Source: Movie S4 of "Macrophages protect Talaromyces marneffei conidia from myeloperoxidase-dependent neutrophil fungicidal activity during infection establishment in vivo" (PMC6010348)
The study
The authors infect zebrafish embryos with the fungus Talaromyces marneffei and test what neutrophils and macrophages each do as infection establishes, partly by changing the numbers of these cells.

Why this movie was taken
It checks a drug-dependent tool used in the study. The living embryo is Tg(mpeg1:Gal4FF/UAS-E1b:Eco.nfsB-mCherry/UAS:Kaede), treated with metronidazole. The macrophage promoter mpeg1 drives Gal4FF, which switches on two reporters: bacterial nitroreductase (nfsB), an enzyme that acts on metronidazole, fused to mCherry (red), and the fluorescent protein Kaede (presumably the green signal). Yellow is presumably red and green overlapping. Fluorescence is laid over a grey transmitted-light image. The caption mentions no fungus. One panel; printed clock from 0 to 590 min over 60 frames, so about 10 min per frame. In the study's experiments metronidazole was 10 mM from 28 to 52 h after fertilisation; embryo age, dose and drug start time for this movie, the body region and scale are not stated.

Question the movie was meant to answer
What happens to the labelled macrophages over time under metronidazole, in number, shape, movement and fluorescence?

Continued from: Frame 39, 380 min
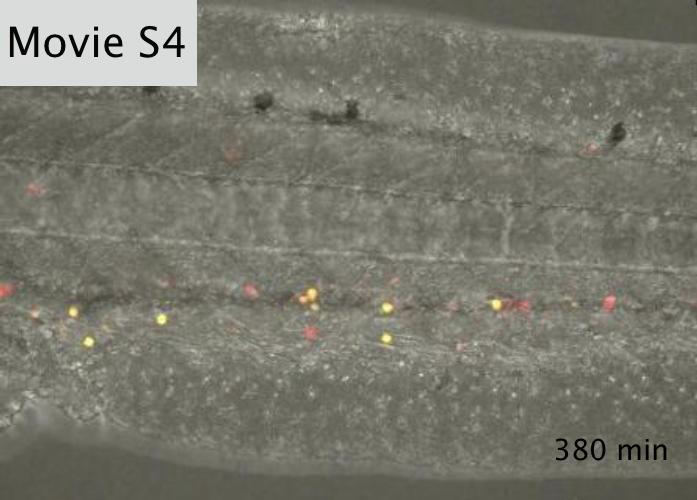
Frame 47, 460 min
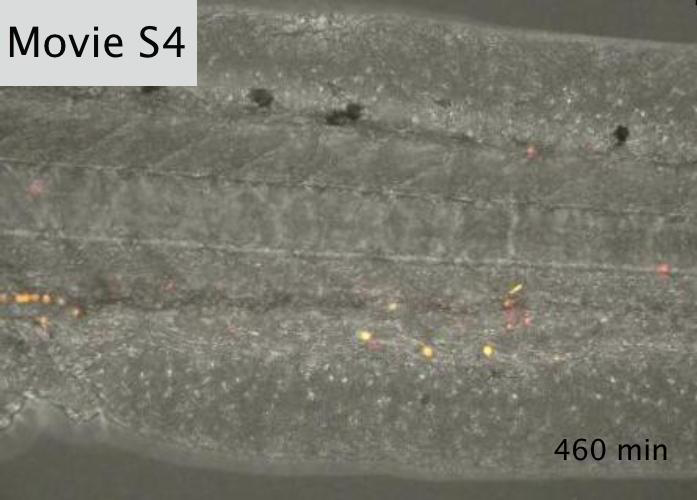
The resident macrophages below the notochord are now almost all lost, and their remains are being cleared or carried off. The fragments of the former triangular cell dwindled to one small body and were gone by 420 min, and by 450 min the middle of the old cluster held only faint mCherry traces. No cell still shows convincing arms or stepwise crawling, so nitroreductase damage probably spared few or none here. With macrophages depleted, other cells could be taking up debris, such as the scavenger endothelial cells that remove circulating particles in the caudal vein (PMC9665412), but this is not visible.

The grainy mCherry remnant toward the tail stayed nearly in place until 450 min, then looked dimmer and rearranged. Its round double-labelled neighbour held the same spot through 440 min and had left it by 450 min.

Round bodies, including mCherry-only ones, still come and go, and several returned at 460 min. A row of similar beads along the probable vessel near the head, and a streak toward the tail, could be bodies moving during image capture. Circulating dying cells or debris fit better than new macrophages, though survivors remain possible.

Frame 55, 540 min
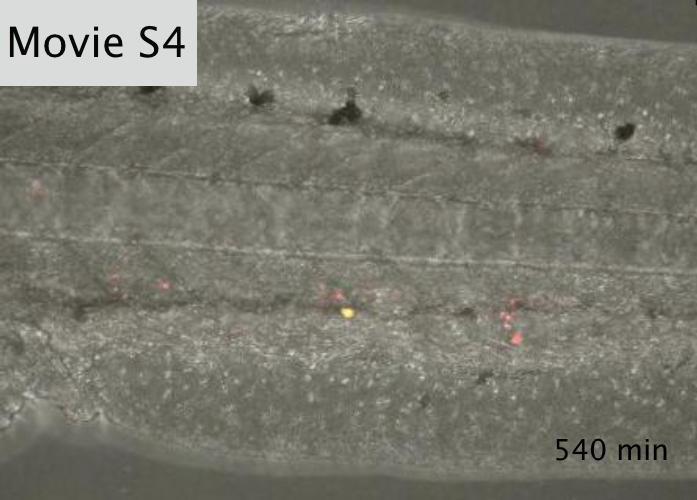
The macrophage population has collapsed, leaving mostly immobile debris, as expected if nitroreductase killed nearly all the cells that made it. The double-labelled bodies around the old cluster were nearly all gone by 470 min, and only isolated ones appeared later, mostly for a single frame, which fits drifting or circulating remains. A bright, compact one has appeared at 540 min and may be another visitor or a rounded survivor. An mCherry body beside the dorsal margin instead stayed put from 460 to 480 min before leaving, so some remains lodge, or are carried by slower cells.

The mCherry remnant toward the tail keeps its place but lost its Kaede-rich part by 490 min, consistent with the guess that mCherry outlasts Kaede in debris. A round mCherry body appeared beside it at 500 min, was missing at 510 min and was back from 520 min. It could be a loose fragment, or debris inside an unlabelled phagocyte. Clearance is therefore slow or incomplete, perhaps because the main debris-eating cells are themselves gone.

The notochord, muscle blocks and pigment cells remain intact, so the damage looks largely confined to the labelled cells.

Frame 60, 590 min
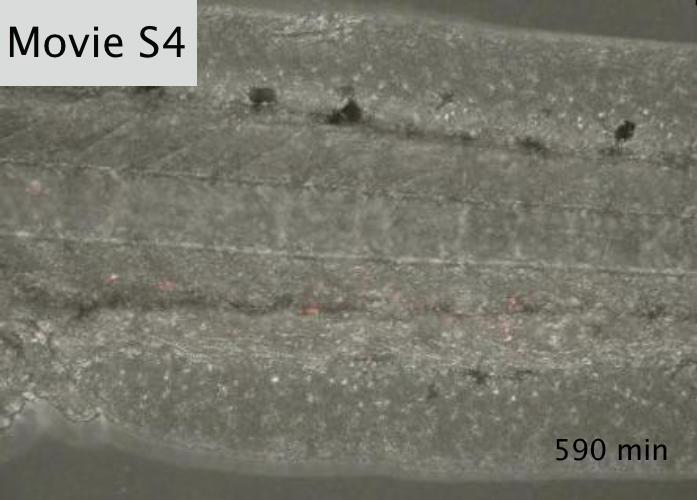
The macrophage system here has ended in near-complete loss, with none showing arms or convincing crawling and only faint, mostly mCherry remains below the notochord and one dim patch over it. The bright double-labelled body that appeared at 540 min was not a single-frame visitor: it stayed for at least 30 minutes, edging headward while compact. It could have been a rounded late survivor, or debris moved by tissue or an unlabelled phagocyte. By 580 min, only a dim, mostly mCherry spot lay slightly farther headward. If this is the same body, membrane leakage or an acidic phagosome may have removed the Kaede signal first.

The tailward remnant dimmed and lost its round companion by 560 min, so debris is still being cleared or dispersed. Other mCherry bodies appeared for single frames, consistent with circulation.

Overall, about two hours of active crawling gave way to slowing, near-immobility, fragmentation and loss while neighbouring tissue stayed intact, consistent with nitroreductase-dependent killing. Fixed cells kept a steady mCherry signal until they were lost, so simple bleaching is unlikely, but without an untreated control here, imaging damage cannot be excluded.

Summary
The macrophages make nitroreductase-mCherry and Kaede through mpeg1-driven Gal4FF. In other work, nitroreductase converts metronidazole into DNA-damaging products that kill the cell making it. At 0 min, about 40 to 50 labelled macrophages occupied the tail, mostly below the notochord. For about the first 100 min they crawled, branched and rounded reversibly, so early rounding did not mean death. From about 110 min they slowed, and by 180 to 240 min the median shift in ten minutes was about a quarter of that in the first hour. The first convincing breakdown came at 200 to 230 min, when a ventral mCherry-only cell became grainy and fragmented. Losses then ran in parallel: along the dorsal margin and over the muscle mainly from 230 to 320 min, and in the main cluster from about 240 min, including its largest cell between 300 and 310 min. Most of the last anchored cluster cells broke up from 340 to 380 min. By 460 min, no labelled cell showed convincing arms or stepwise crawling. At 590 min, only faint, mostly mCherry remnants remained. The notochord and muscle stayed intact, and pigment cells darkened, so the embryo was still developing while its labelled macrophages disappeared.

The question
Under metronidazole, labelled macrophages fell from about 40 to 50 to none recognisable as intact, crawling cells. Labelled area fell by about a third by 200 min, partly because cells contracted, to below half by 260 min and to about a tenth by 410 min. The order was loss of motility, rounding or beading, fragmentation, then dim remnants in which Kaede often faded before the last mCherry. Fixed cells kept a steady mCherry signal for hours and then lost it within 10 to 20 min, so simple bleaching does not explain the loss.

The movie answers the descriptive question clearly, although exact counts are limited by overlap, depth and drifting bodies. It answers the causal question only partly: no untreated or nitroreductase-negative control is shown, so imaging damage remains possible, and an unknown drug start time prevents measuring the true lag. Macrophages that lost or never made reporter would be missed.

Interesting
Macrophages nearly stop moving tens of minutes to hours before they break up. Sublethal damage may disable adhesion or energy supply first, so motility could be an earlier readout of ablation than cell number. The slowing is clear, its cause a guess; track untreated siblings under the same imaging, with a death marker.

Remnants keep mCherry after Kaede is gone. Kaede may be degraded or quenched in acidic phagosomes, where mCherry resists acid (PMC3931630); photoconversion could contribute. The pattern is fairly clear, its cause a guess. Label lysosomes, and image Kaede's converted and unconverted forms in untreated siblings.

Round bodies appear, jump and vanish, especially after 290 min. Dying macrophages may detach into the vein plexus and circulate, so local loss would combine death with export. Occasional single-frame bodies before the first breakdown suggest some living labelled cells may circulate too. Moderately likely; faster imaging with a vessel reporter and a death marker would test it.

A mainly Kaede cell was also lost, and some debris persisted for hours. The cell may have held enough dim enzyme or moved out of focus; killing by neighbours is less likely, because reduced metronidazole showed no cell-to-cell transfer in other systems (PMC8215503). Slow clearance may reflect loss of the main debris-eating cells. Both are weak inferences. Mix nitroreductase-positive and nitroreductase-negative macrophages to test bystander killing, and label neutrophils and endothelium to see which cells take up debris.

